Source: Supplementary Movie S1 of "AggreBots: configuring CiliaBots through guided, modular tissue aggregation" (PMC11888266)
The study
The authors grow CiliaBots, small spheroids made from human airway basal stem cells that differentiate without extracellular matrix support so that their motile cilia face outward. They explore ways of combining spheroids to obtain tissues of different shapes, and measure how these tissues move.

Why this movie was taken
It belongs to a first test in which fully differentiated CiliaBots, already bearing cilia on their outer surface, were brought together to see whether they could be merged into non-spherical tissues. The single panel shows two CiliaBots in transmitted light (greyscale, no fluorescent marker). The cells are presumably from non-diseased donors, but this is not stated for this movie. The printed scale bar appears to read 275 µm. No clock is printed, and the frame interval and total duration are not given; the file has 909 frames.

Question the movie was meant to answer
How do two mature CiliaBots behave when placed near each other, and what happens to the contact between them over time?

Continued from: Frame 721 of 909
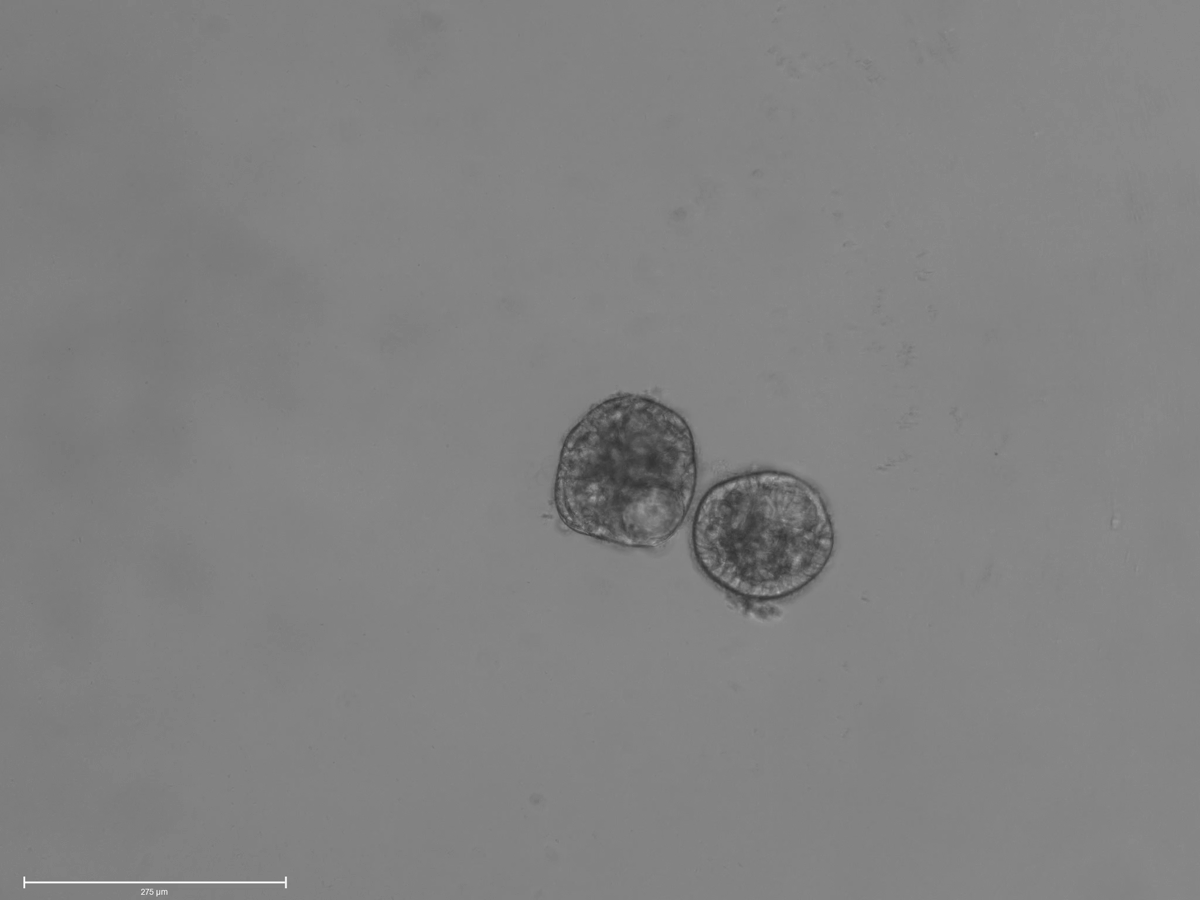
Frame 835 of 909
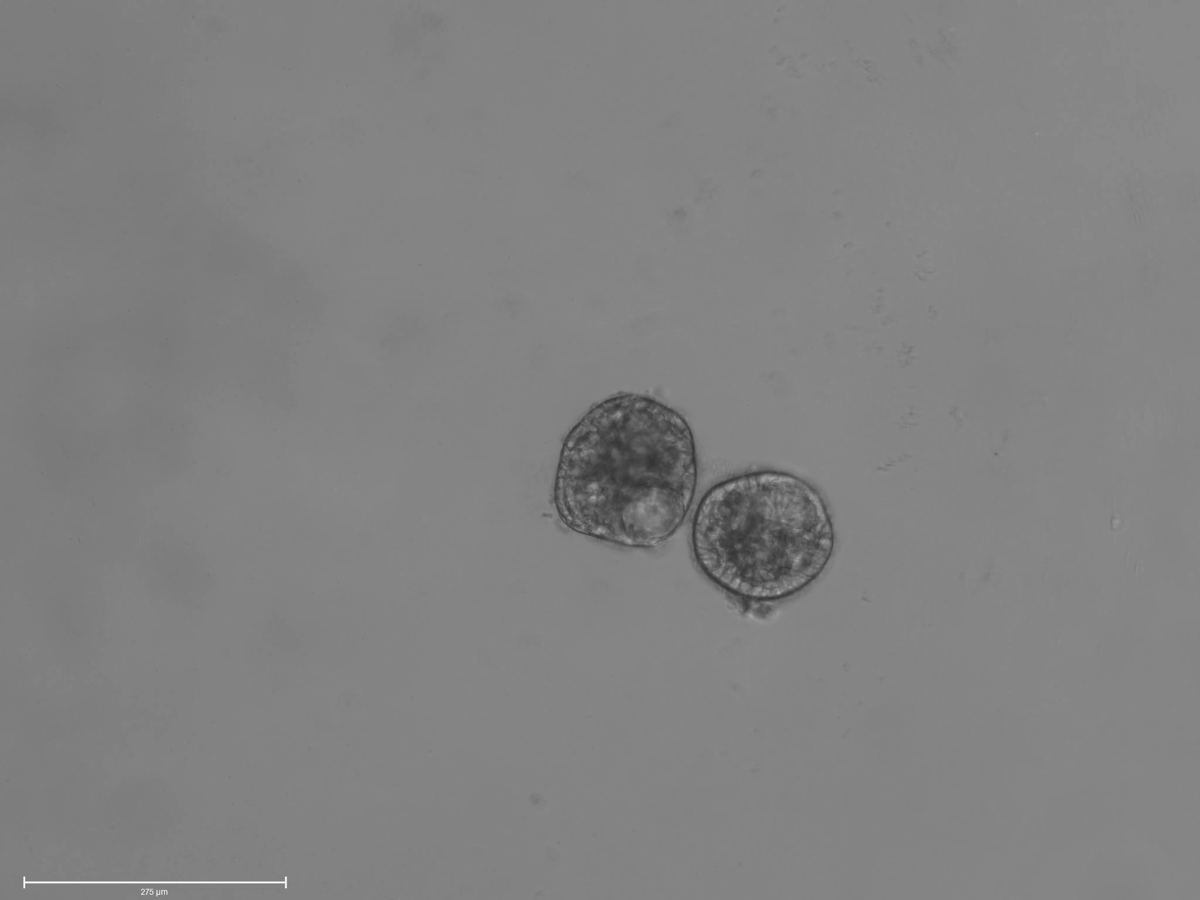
The rounder CiliaBot's attached clump is reshaped while the epithelium beneath it stays put. From about frame 793 its free lobe draws in some 7 µm toward its base, mostly within 40 frames, leaving a compact mass beside a dark knob at the epithelium. A fringe patch at the clump's base flickers rhythmically, and fluid is being stirred around both spheroids. Cilia therefore probably pull or fold this soft mucus or loosely held shed material, although release of a sticking point on the dish could also let it recoil.

Each body shifts by only about half a micrometre, and neither visibly turns. Moving loose material takes less force than moving a whole spheroid, so active cilia can rearrange the clump without displacing the tissue.

At the near-contact, each epithelium keeps its own curved edge, without a neck or flattening. The cells still give no visible sign of joining the tissues.

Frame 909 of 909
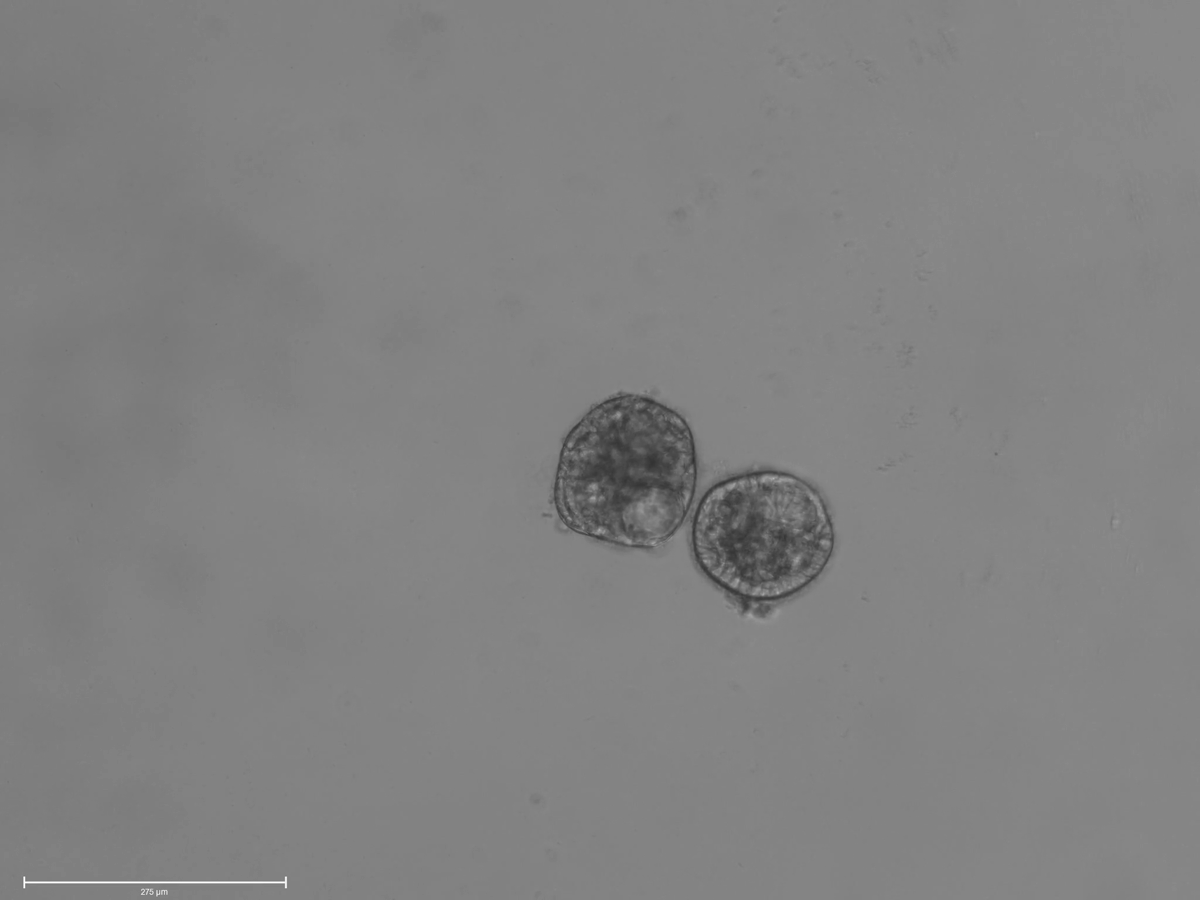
The two CiliaBots end the movie as separate but active tissues. Neither body shifts by more than about 0.3 µm in this last stretch, while the clump's free lobe draws in by about another micrometre and otherwise keeps its compact form. The fringe patches still flicker rhythmically, so the cilia have not stopped.

Across the whole recording, the rounder spheroid slid about 7 µm sideways along its neighbour and both bodies turned by some 2–3°, yet their edges stayed about 11 µm apart. They trembled together along the line joining them but independently across it. The near-contact thus passes a push from one tissue to the other without holding them against slip, which fits ciliary coats, mucus or trapped fluid between them more readily than a firm junctional bond. Continual agitation by outward cilia probably denies the cells a steady contact.

In airway epithelium E-cadherin lies on lateral membranes (PMC8097322), so two apical faces also offer few adhesion sites. Airway organoid fusion takes hours to days (PMC8097322), so the movie shows no fusion, not an inability to fuse.

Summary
CiliaBots are airway epithelia turned inside out, with lateral junctions holding each sheet together and the ciliated apical surface facing the medium. Here two mature spheroids lie almost touching from frame 1 to frame 909 (no clock), and their cilia are at work. Patches of both fringes flicker rhythmically, each at its own rate. Particles leave the cavity-bearing spheroid's far flank (from about frame 25) and lower corner (from about frame 333), slowing with distance. Others accelerate into the rounder one's outer flank (frames 300–410). Single cilia are not resolved.

The bodies neither swim nor merge. The cavity-bearing one creeps toward its tufted end and largely returns. The rounder one drifts about 6 µm toward its clump and the neighbour's side, mostly between frames 290 and 700. Both turn by 2–3°. From about frame 793 the clump's free lobe draws in by some 7 µm. No neck or shared boundary forms.

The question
Placed side by side, these CiliaBots keep a mobile contact. Their edges stay about 11 µm apart throughout, while the rounder one slides about 7 µm along its neighbour. Both tremble by about 0.2 µm, in step along the line joining them and independently across it. The contact therefore transmits a push but does not stop slip, which argues against a firm bond.

The movie answers the question partly. It shows that no fusion occurs and that active surfaces keep the pair agitated. Ciliary agitation preventing stable adhesion is the probable reason, but few exposed adhesion sites would look the same, and no cilia-inhibited pair is shown. Duration also limits the answer. Healthy airway spheroids beat at about 9 Hz (PMC5364668), and seeing so regular a rhythm suggests that images were taken fractions of a second apart, so the movie probably lasts tens of seconds. Airway organoid fusion takes hours to days (PMC8097322).

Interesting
First, the pair works as a small pump, with inflow at the rounder one's outer flank and outflow at its neighbour's far side and corner. I am confident of the particle movements and fairly confident that cilia cause them. Seeding beads and stopping cilia would test this, and show whether two CiliaBots pump differently from one.

Second, the gap is constant and slippery, perhaps one or two ciliary lengths wide. Interleaved coats, mucus or trapped fluid might act as a cushion that keeps membranes apart. This is a guess. High-speed imaging with acetylated tubulin and E-cadherin staining, mucolytic treatment, and pairing of immature or cilia-deficient spheroids would separate the possibilities.

Third, the clump's free end hardly follows the rounder body until it is suddenly drawn in late. It may be mucus that sticks to the dish, tethers the tissue and then lets go, or material that cilia gather. A non-stick dish and ciliary inhibition would tell these apart.

